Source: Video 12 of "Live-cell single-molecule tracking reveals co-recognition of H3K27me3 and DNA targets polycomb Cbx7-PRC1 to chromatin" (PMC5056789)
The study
The authors track single molecules of the Cbx proteins, subunits of the Polycomb complex PRC1, in the nuclei of living mouse embryonic stem cells, and use mutant cell lines and mutant proteins to test what brings them to chromatin.

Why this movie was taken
It is one of a set comparing Cbx proteins in Eed knockout cells. Eed is a core component of PRC2, the complex that makes the histone mark H3K27me3. The cells stably carry Cbx7 fused to HaloTag, at basal expression without doxycycline, sparsely labelled with the fluorescent ligand JF549, so that spots can be followed as individual HaloTag-Cbx7 molecules. The signal is shown in green; there is no second marker. Single panel, inclined (HILO) illumination, 100x objective; a 2D projection of 3D motion. 500 frames, 30 ms exposure with no dark interval, printed clock 0 to 14970 ms. Scale bar 2 µm.

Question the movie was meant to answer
How do individual Cbx7 molecules move in the nucleus when Eed is absent, and what fractions are stationary, slowly moving or fast?

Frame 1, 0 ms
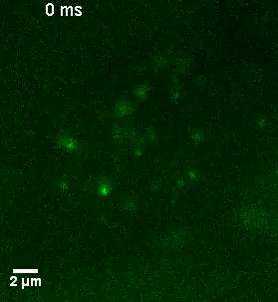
Cbx7 is a subunit of canonical PRC1, the Polycomb complex that compacts chromatin and helps keep developmental genes silent in embryonic stem cells. In normal cells, PRC2 deposits H3K27me3, and the Cbx7 chromodomain can dock on that mark, while the Cbx7 C-terminal box joins it to Ring1b and the rest of PRC1. Between binding events Cbx7 should diffuse through the nucleoplasm, searching for sites. Without Eed, PRC2 is unstable and H3K27me3 is lost, so this cell tests how much Cbx7 binding survives on other contacts, such as DNA, RNA or its PRC1 partners.

At the start, about a dozen HaloTag-Cbx7 signals are scattered over a region roughly 11 µm across, plausibly one nucleus, though no marker outlines it. A few are compact, the brightest near one edge of the group, so those molecules moved little during the 30 ms exposure and are candidates for chromatin binding. The brightest could hold more than one labelled molecule. Others are broad hazes, either molecules that diffused during the exposure or molecules above or below the focal plane. One frame cannot separate bound from slow molecules; that depends on which spots hold their position in the coming frames.

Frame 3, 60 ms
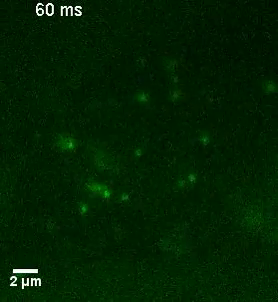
Cbx7 already splits into molecules that stay put and molecules that move. The compact signal in the centre and the core of the bright one at the nuclear group's flank hold position through three consecutive exposures, as expected for chromatin-held Cbx7. The close pair opposite shifts by only about 0.3 µm or less. So some confinement persists without Eed, though 60 ms cannot distinguish brief, weak contacts from stable binding.

Other molecules move while remaining trackable: two shift by roughly 0.5 to 0.7 µm, too far for localisation error and probably slow diffusion. The brightest signal resolves into two about 1 µm apart, supporting the earlier suspicion that it held more than one molecule, although a neighbour could have diffused in. Its second part then smears into a streak, suggesting movement within one exposure.

One broad signal vanishes by 60 ms, through bleaching, fast diffusion or leaving the focal plane. A compact one appears nearby the bright pair, probably a molecule entering focus or slowing down.

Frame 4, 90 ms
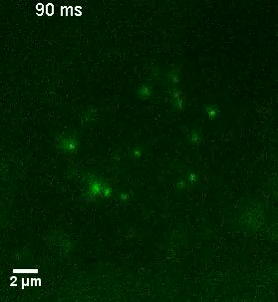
Most compact Cbx7 signals keep their position for another exposure, while a mobile minority moves on. The central molecule, the close pair and the compact member of the bright pair each shift by no more than about 0.15 µm, so the central one has now stayed put for four exposures. That strengthens the case for chromatin contact without Eed, but 90 ms is still too short to tell brief contacts from stable ones.

The smeared partner in the bright pair is now compact and brighter. A diffusing Cbx7 may have been caught on chromatin, though refocusing or a second molecule arriving could look the same.

An upper molecule moves about 0.5 µm, consistent with slow diffusion. Toward the right flank, one signal is replaced by two, about 0.8 and 2 µm away; the nearer is the likelier continuation, but the link is ambiguous. The compact signal below the bright pair disappears, through bleaching, defocus or release followed by fast diffusion.

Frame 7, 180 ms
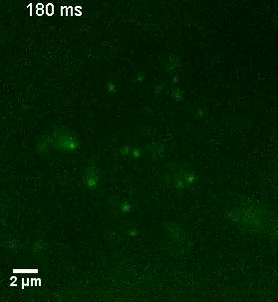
Cbx7 keeps a small set of long-held molecules while the mobile ones turn over around them. The central molecule has now stayed within about 0.1–0.2 µm for seven exposures, and the close pair and the core on the nuclear flank also hold. So do two upper molecules about 1.3 µm apart: a brighter one in place since the start and a dim, compact one seen in every exposure since 30 ms. Probably these are tethered to chromatin through contacts that do not need H3K27me3, although 180 ms still cannot separate brief from stable binding.

The bright pair behaves less like two bound molecules: they close to about 0.5 µm, separate to about 1.1 µm, then one disappears while the other drifts in steps of about 0.3 to 0.5 µm. That weakens my earlier suggestion of capture on chromatin; slow diffusion or loose confinement fits better, though identities are uncertain after the near-merger.

The molecule beside that pair moves up to 0.9 µm per exposure and is clearly mobile. The bright right-flank molecule holds until 120 ms, then vanishes, through release, bleaching or defocus.

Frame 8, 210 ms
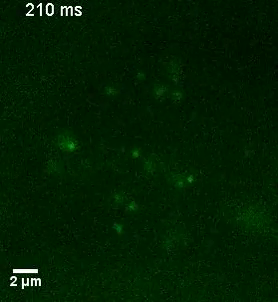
Without Eed, the Cbx7 molecules most likely tethered to chromatin hold for another 30 ms while several around them are lost or move. The central molecule shifts by less than 0.1 µm for an eighth exposure, and the flank core and the close pair opposite it also hold. In the upper group, several molecules move only about 0.1 to 0.3 µm, which fits confinement or very slow motion, though the dimmer ones are poorly localised.

The central molecule's dimmer neighbour, under 1 µm away, disappears, as does the bright compact molecule between the flank core and the lower group. Neither leaves a clear compact successor close by, so bleaching, defocus or release into fast diffusion all remain possible.

In the lower group, one molecule probably steps about 0.5 µm. The lowest now appears about 1.3 µm from its predecessor; because it is compact rather than smeared, it may instead be another molecule coming into focus, so I would not treat that gap as a measured jump.

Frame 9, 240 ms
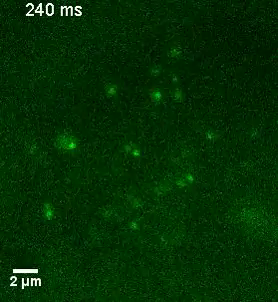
Cbx7 keeps its few tethered molecules while the mobile pool around them is reshuffled within one exposure. The central molecule (ninth exposure), the flank core and the close pair each stay within about 0.1 µm, adding to the case for chromatin contacts that do not need H3K27me3. The whole frame is brighter, so their apparent brightening says nothing about binding.

The lower trio does not hold. Its compact lowest member is gone from its place, and the nearest compact signal is about 1.3 µm away, so compactness in one exposure was a poor sign of binding there; whether it is the same molecule is unclear.

Below the flank core, a bright, elongated signal appears over 3 µm from any clear predecessor. That is implausibly far for Cbx7 in 30 ms, so it probably came from another focal depth or recovered from a dark state; its length suggests movement during exposure or two molecules. In the upper group, one molecule shifts about 0.5 µm and sharpens, consistent with slowing or refocusing.

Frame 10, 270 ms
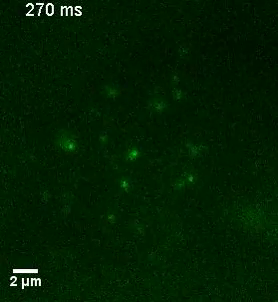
Cbx7 splits along the same line as before: tethered molecules stay and mobile ones change state within one exposure. The central molecule, the flank core and the close pair each shift by no more than about 0.15 µm. The central one looks broader, and because its dimmer neighbour is no longer separate, overlap could explain that. I still favour chromatin tethering without Eed, here for a tenth exposure.

The bright upper molecule that had sharpened now shifts about 0.8 µm and blurs, which favours brief slowing or refocusing over lasting capture. The elongated signal below the flank core is gone, leaving only a faint one about 1.3 µm away, so it was mobile, bleached or left focus.

Below the central molecule, a compact signal appears about 1.8 µm from the nearest candidate, so a molecule entering focus is likelier than a step. The whole frame is dimmer, so general fading does not indicate unbinding.

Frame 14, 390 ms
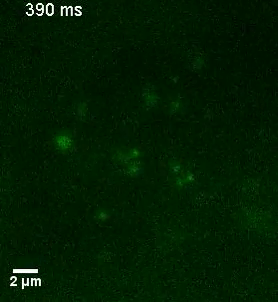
One long-held Cbx7 molecule is probably lost while others stay tethered without Eed. The flank core holds through 360 ms, though dimmer, then by 390 ms only a broad signal remains about 0.6 µm from its site, probably the hazy neighbour already beside it. Release, bleaching and defocus all fit, so this does not give a residence time. The brighter of the two held upper molecules keeps its place to 360 ms, then blurs and appears about 0.8 µm away, probably freed or joined by another.

The central molecule stays within about 0.1 µm from 300 to 390 ms, making fourteen exposures and supporting overlap, not movement, behind its broadening at 270 ms. The close pair also holds, and the dim upper molecule keeps its place throughout, a further tethering candidate.

Below the centre, a molecule wanders about 0.4 µm per exposure, alternating compact and blurred, which fits slow diffusion or loose confinement. Its likely successor then lies about 1.1 µm away, so it may have been freed, or another molecule arrived. A bright third signal beside the pair at 360 ms has left that place by 390 ms, when a dimmer one lies about 1.7 µm off on the pair's other side: one diffusing molecule or two different ones, not demonstrated binding.

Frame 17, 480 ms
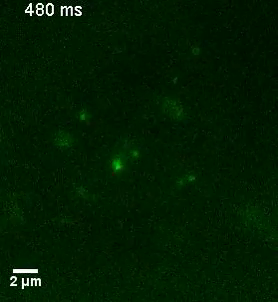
Cbx7 keeps its tethered set without Eed, while a neighbour shows that a broad signal need not mean fast diffusion. The central molecule stays within about 0.15 µm, reaching seventeen exposures, and the close pair and dim upper molecule also hold. The hazy molecule at the flank core's site drifts only about 0.3 µm over four exposures, so it is probably slow or held above or below focus.

Beside the central molecule, a blurred Cbx7 at 450 ms is followed by a bright, compact signal about 0.9 µm away. Slowing, refocusing or a second molecule could explain this. An upper molecule is compact for two exposures with about a 0.3 µm step, then only a broad signal remains about 2 µm away: a brief pause or a defocus. The lowest molecule shifts about 1.2 µm, consistent with faster diffusion; later links are ambiguous. The dimmer signal beside the close pair is gone by 420 ms, so it only passed by.

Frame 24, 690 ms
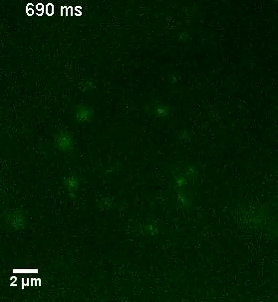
Without Eed, two of the Cbx7 molecules I took as tethered leave their sites, while others stay. The central molecule holds until 510 ms, eighteen exposures, and its site is empty at 540 ms. A signal about 1.4 µm away then is better explained by a haze already beside the bright neighbour. Abrupt loss fits bleaching, release or defocus, so about half a second is only a minimum for how long it stayed put.

In the close pair, one member keeps its place to 690 ms. From 630 ms the other's site is no longer clearly occupied, and only a faint signal about 0.6 µm away remains, perhaps release into slow motion. The dim upper molecule also holds.

The hazy flank molecule stays within about 0.2 µm, favouring tethering above or below focus over free diffusion.

The bright neighbour steps about 0.5, then 1.2 µm, and has no clear successor by 600 ms, so its compactness at 480 ms was not lasting capture. One mobile upper molecule probably takes 0.7–0.8 µm steps.

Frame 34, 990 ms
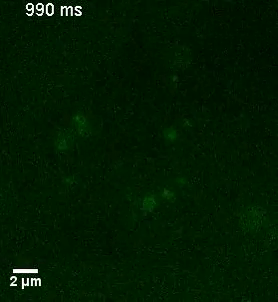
A few Cbx7 molecules stay tethered without Eed while neighbours wander past them. The dim upper molecule is at its site in every exposure to 990 ms, and the hazy flank molecule stays within about 0.2 µm. The remaining member of the close pair also keeps its site, though it is dim by 990 ms. It has now been there for about a second, far longer than free diffusion should allow, so chromatin contact independent of H3K27me3 remains the best reading.

That site looks elongated at 900 ms and resolves into two signals about 1 µm apart at 930 ms. By 990 ms the second has probably moved a further 1.4 µm in two steps, so it was a passing encounter rather than demonstrated capture.

The bright upper molecule near the hazy one takes steps of about 0.3 µm and stays within roughly 1 µm, an intermediate, loosely confined state. Another upper molecule stays within about 0.8 µm to 780 ms and is gone by 810 ms. A signal near that site at 930 ms may be its return or a different molecule.

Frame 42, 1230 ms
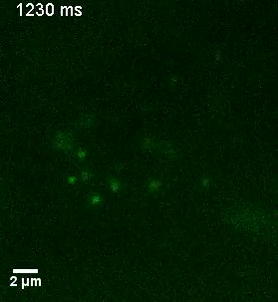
Without Eed, one Cbx7 tether ends while other molecules pause or wander. The close pair's remaining molecule, at its site in every exposure from 0 to 990 ms, is gone at 1020 ms, and the site stays empty to 1230 ms. Bleaching, release or defocus all fit, so about a second is a minimum hold, and chromatin contact that does not need H3K27me3 remains its best explanation. The visitor that passed it lies about 1.6 µm away at 990 ms and stays within about 0.8 µm to 1170 ms, loosely confined rather than captured. The dim upper molecule and the hazy flank molecule still hold.

The molecule above the hazy one is compact and within about 0.1 µm in five exposures from 1020 to 1140 ms, then gone by 1170 ms: a transient contact ended by release, bleaching or defocus. Another, below the hazy one, steps up to 0.6 µm until 1110 ms, then stays within about 0.5 µm to 1230 ms, so it has slowed.

Others diffuse slowly. A molecule near the middle of the group moves up to 1 µm per exposure, and one on the right flank 0.3–0.8 µm. The lowest signal is bright at 1140 ms, faint at 1200 ms and bright again by 1230 ms, perhaps one molecule moving through focus.

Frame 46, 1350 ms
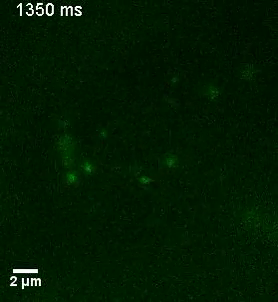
Most visible Cbx7 in this interval wanders slowly, and only a few molecules keep their sites without Eed. The dim upper molecule holds in every exposure, and the hazy flank molecule stays within about 0.2 µm until its signal lengthens at 1350 ms, probably because a second molecule lies beside it. The compact molecule below them jitters by 0.2–0.4 µm but stays within about 0.4 µm, more like loose confinement or weak chromatin contact than a rigid tether.

The molecule between them steps 0.3–0.7 µm and ends about 1.3 µm from its start while looking compact in several exposures, so sharpness alone does not mark binding. A molecule toward the middle makes similar steps. Its neighbour probably moves 0.5, then 1.3 µm, blurs and disappears.

The lowest molecule is lost by 1260 ms, and one on the right flank streaks at 1320 ms, then vanishes, through faster motion, defocus or bleaching. Newly visible signals about 12–17 µm from the hazy molecule may belong to another nucleus.

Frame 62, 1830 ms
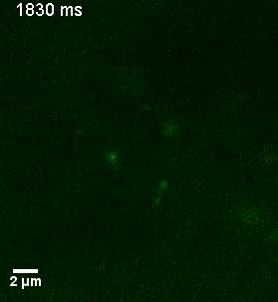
The longest-held Cbx7 molecules are now lost, while those replacing them mostly wander. The dim upper molecule keeps its site in every exposure to 1800 ms and is gone at 1830 ms. It has been there since at least 30 ms, with scatter under 0.1 µm, so it held for at least about 1.8 s; contact that does not need H3K27me3 remains its best explanation, and its abrupt end fits release, bleaching or defocus. The hazy flank molecule is broadened by an apparent neighbour at 1590 ms but stays to 1650 ms and is gone at 1680 ms. It barely moved after the flank core beside it was lost, for about 1.3 s, so it was probably also bound, out of focus. The compact molecule below it holds to 1440 ms, then disappears.

Toward the middle, two molecules compact at 1590 ms probably shift about 0.7 µm by 1680 ms. The upper then moves about 1.3 µm in 60 ms and blurs, and the lower goes on in steps of about 0.4–1.4 µm to 1830 ms, which fits diffusion. At 1830 ms, another signal is stretched over about 1.5 µm, from movement within the exposure or two molecules. The distant right-hand haze stays put, so it could be out-of-focus bound molecules or background.

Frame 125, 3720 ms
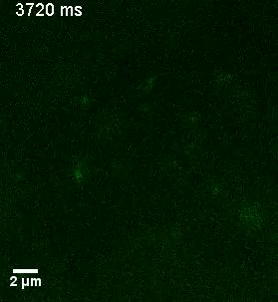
Without Eed, no compact Cbx7 signal holds its site for long over this interval, unlike the molecules that held for half a second to 1.8 s earlier. Most bright molecules are traceable for only a few exposures, stepping about 0.5–1.5 µm or vanishing. The longest stays are weak: a dim signal remains within about 0.4 µm from 2250 to 2460 ms, though not seen in every exposure, and a brighter one stays within about 1 µm from 2370 to 2550 ms, nearly still in only its last three exposures. This fits brief contacts or loose confinement separated by diffusion, though few molecules are in view and bleaching or defocus could also cut bindings short.

Only faint signals are visible at 2760 ms, yet several compact ones are present by 3090 and 3420 ms, at other sites. Visible Cbx7 is therefore being replenished, probably by molecules moving into focus or slowing down, with dye recovery from a dark state also possible. Still, fewer are visible than at the start, as bleaching would predict.

The broad haze on the right stays within about 0.3 µm throughout. Its persistence and width favour background or several out-of-focus molecules, so I would not count it as one bound Cbx7.

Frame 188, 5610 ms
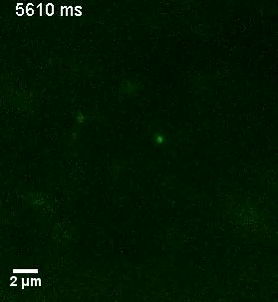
Cbx7 returns to near-stationary states late in the movie, so the scarcity of held molecules up to 3720 ms did not mean that lasting contacts had ended without Eed. In the middle of the group, one molecule is visible in every exposure from 4590 to 5610 ms and sharpens at about 5010 ms. It creeps about 0.9 µm over that second in steps of about 0.15 µm, then stays near one place from 5280 to 5610 ms. Free diffusion would carry it much farther, so it is probably on chromatin, held loosely or carried by a moving locus.

A bright upper molecule stays within about 0.5 µm for ten exposures, 4740–5010 ms, then shifts about 0.9 µm: a hold of about 0.3 s, ended perhaps by release. At 5280–5340 ms a signal is nearly still about 0.4 µm from that site, perhaps the same molecule rebinding; by 5610 ms the nearest is about 0.8 µm farther on. Its neighbour shifts about 1.2 µm between sightings, then is lost. The compact molecule at 4020 ms has no clear successor by 4350 ms.

With only a few Cbx7 molecules visible in each exposure, bound fractions cannot be judged here. The broad right-hand haze persists but dims by the end, compatible with bleaching or defocus.

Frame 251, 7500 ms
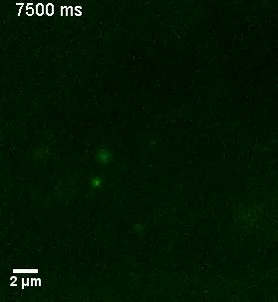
Without Eed, the bright middle Cbx7 molecule seems to dwell at one place, then hop to another nearby. It is visible in every exposure to 6900 ms and usually shifts only about 0.1 µm between exposures, but jumps about 0.9 µm at 5730 ms and 0.6 µm at 6150 ms. After each jump it stays near its new place for about 0.4 s, and by 6810 ms it is back within about 0.2 µm of its 5610 ms position. Release and rebinding within one chromatin neighbourhood fits better than steady slow diffusion or the single tether I favoured, although replacement by a second molecule at a jump cannot be excluded. At 6840 ms it dims about threefold in one exposure and is lost by 6930 ms, through bleaching of a second dye, defocus or replacement.

Nearby, visible Cbx7 turns over. The upper molecule moves about 0.4 µm by 5940 ms, then has no secure successor. A molecule to the left stays within about 1 µm from 6660 to 6930 ms, loosely confined. Another wanders in steps up to about 0.9 µm from 7140 ms, then stays within about 0.1 µm from 7350 to 7500 ms, a new tethering candidate, probably slightly out of focus because it is broad. The compact one below it has just moved about 0.5 µm, so its sharpness alone does not show binding.

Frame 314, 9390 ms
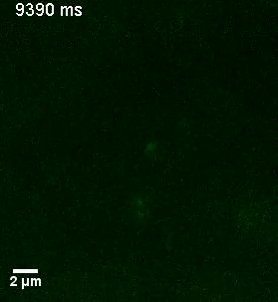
Without Eed, visible Cbx7 mostly turns over, but one bright molecule is held for about a third of a second. The broad tethering candidate and the compact molecule below it are both gone from their places at 7530 ms, so that candidate's hold was short, or was cut off by bleaching or defocus. A bright molecule then appears over 4 µm above at 7740 ms and stays within about 0.5 µm for twelve exposures, to 8070 ms, in steps of about 0.1–0.2 µm. That suggests brief, loose chromatin contact. It then dims and moves in larger steps, up to about 1 µm, and is lost by 8400 ms, as release or movement out of focus would predict.

Lower down, a dimmer signal stays within about 0.5 µm for nine exposures, 7980–8220 ms, and is then lost. A blurred one lies about 0.4–0.5 µm from that place at 8760 ms: an excursion out of focus, a dark state or a different molecule all fit. The elongated signal at 9390 ms has two maxima about 1 µm apart, from two molecules or movement during exposure.

Some exposures now show only haze, as bleaching would predict; this scarcity does not measure the bound fraction.

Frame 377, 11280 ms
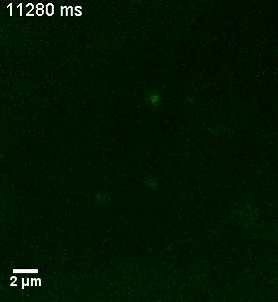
Without Eed, bright Cbx7 molecules in this interval pause for a few exposures at most and then move on. One stays within about 0.5 µm for five exposures, 9660–9780 ms, then shifts about 1.5 µm, a brief pause followed by release or faster diffusion. The compact molecules seen at 10320 and 10650 ms shift about 0.2–0.6 µm in the following exposures, so slow diffusion fits them better than binding.

Low in the group, signals recur within about 2 µm from 10440 ms. From 10740 to 10980 ms one probably stays within about 1 µm while moving up to 0.9 µm per exposure, which suggests loose confinement. Higher up, a bright molecule can be followed from 11070 to 11280 ms in steps of about 0.2–1.0 µm, as slow diffusion predicts.

A dim, broad signal low in the group appears at about 11220 ms where nothing was visible before, so a molecule has probably arrived there, out of focus. With four signals at 11280 ms, two of them clearly dim, after almost none at 10020 ms, unbleached Cbx7 still replenishes the focal plane. The right-hand haze persists.

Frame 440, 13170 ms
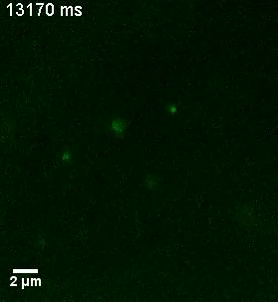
Even this late, and without Eed, at least one Cbx7 signal appears tethered while the brighter molecules wander or turn over. The dim signal low in the group stays within about 0.3 µm in almost every exposure to 13170 ms. Free diffusion would have carried it away, so a molecule bound to chromatin out of focus fits best. Because its site was blank until about 11220 ms, fixed background is unlikely. If it is a single molecule, it has held for at least 1.9 s, slightly longer than the earlier 1.8 s hold; it was brighter in its first few hundred milliseconds, so a second molecule may have been there too.

The bright upper Cbx7 is mobile: after a near-pause to 11400 ms it wanders in steps of about 0.4–1.2 µm and has no clear successor by 12240 ms, so slow diffusion fits better than stable binding. A bright signal is visible for three exposures around 12840 ms and shifts 0.3–0.8 µm.

At 13170 ms three bright signals lie about 4 µm or more from that one. Two have moved about 0.8–1.3 µm since the previous exposure, whereas the compact upper one, first seen at 13140 ms, has moved less than 0.1 µm. It is a binding candidate, but two exposures cannot test it.

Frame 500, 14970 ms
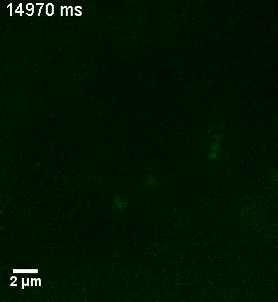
Without Eed, one Cbx7 molecule now gives a very clear tether. The compact upper molecule is visible in every exposure from 13140 to 14730 ms, 54 in all, and scatters by less than 0.1 µm about one point. Its brightness is steady, and it appears and disappears within single exposures, as one fluorophore would. A hold of about 1.6 s is far longer than free diffusion allows and probably reflects DNA, RNA or PRC1 contacts that do not need H3K27me3. It is gone at 14760 ms with no successor nearby; bleaching, release or defocus all fit, so 1.6 s is a minimum.

The other bright molecules turn over by 13770 ms. The left one moves 0.2–0.7 µm per exposure but stays within about 1 µm to 13500 ms, then shifts about 1.5 µm, so it was loosely confined rather than tethered. A late elongated signal suggests movement during exposure or two molecules.

The dim low signal also persists, now for about 3.7 s. Having appeared late, it is unlikely to be fixed background; one or more molecules bound out of focus fit better.

Stationary, slow and mobile Cbx7 therefore coexist without Eed, but their fractions need many tracks and a wild-type comparison.

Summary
Cbx7 searches the nucleus as part of PRC1, normally helped by its chromodomain docking on H3K27me3. Without Eed that mark is lost, yet molecules still show near-stationary and wandering states. A central molecule held its site for eighteen exposures, to 510 ms; the close pair's second member held to 990 ms; a dim upper one stayed in every exposure from 30 to 1800 ms. Around them, others moved roughly 0.3–1.2 µm per exposure, blurred or vanished. From 4590 to 6900 ms a molecule near the middle mostly moved about 0.1 µm per exposure but made two abrupt jumps of 0.6–0.9 µm. Fewer molecules were visible as dye probably bleached, although new ones kept appearing. One bright molecule stayed within about 0.2 µm in all 54 exposures from 13140 to 14730 ms, then was gone. Probably DNA, RNA or PRC1 contacts held the stationary molecules, but no frame identifies the contact.

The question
Partly answered. Without Eed, some Cbx7 is near-stationary (the central molecule, 0–510 ms; the dim upper one, 30–1800 ms; the bright one, 13140–14730 ms). Some is loosely confined (the middle molecule, 4590–6900 ms). Some is more mobile, such as the molecule stepping up to 0.9 µm by 180 ms. Single steps cannot sort slow from fast: 0.5 µm in 30 ms corresponds to roughly 2 µm²/s. True fractions are not answered: fast molecules smear or leave focus and are undercounted, and bleaching or defocus can end any track. As a rough comparison, about a quarter of the sightings here stay within 0.16 µm into the next exposure, against about 35–45% in the study's companion movie with Eed restored, 45–50% for Cbx7 in wild-type cells and about 80% for the histone H2A. That points to less binding without Eed, but it rests on one movie each, with different spot densities and brightness. In other work, acute loss of the PRC2 subunit SUZ12 modestly lowers how often canonical PRC1 binds, without changing how stably it binds [PMC7873255].

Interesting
1. Some molecules held for about 1.6–1.8 s without PRC2 activity. In other work some RING1B and MEL-18 remain at target genes in Eed-null cells and CBX7 still associates with RING1B [PMC3281992]; mouse CBX7 also binds H3K9me3 in vitro [PMC2966406], so heterochromatin is one possible anchor. I am fairly sure of the holds, unsure of the anchor. Test chromodomain, DNA-binding and Ring1b-binding mutants in Eed knockout cells, with a heterochromatin marker and dark-interval imaging to correct residence times for bleaching.

2. The middle molecule (4590–6900 ms) dwelt, jumped 0.6–0.9 µm within one exposure, dwelt again and came back near an earlier position. Release and rebinding in one chromatin neighbourhood, or trapping in a PRC1-rich body, could explain this. Moderate confidence, because replacement at a jump is possible. Test with 3D tracking, return-angle analysis and a second-colour Ring1b or Cbx2.

3. A dim, broad signal low in the group appeared at about 11220 ms and stayed for about 3.7 s, outlasting every bright molecule. Its late arrival argues against fixed background; one or a few Cbx7 molecules bound out of focus, where the light may be weaker and bleaching slower, would fit. Moderate to low confidence. Test by counting bleaching steps, refocusing and imaging cells without HaloTag.

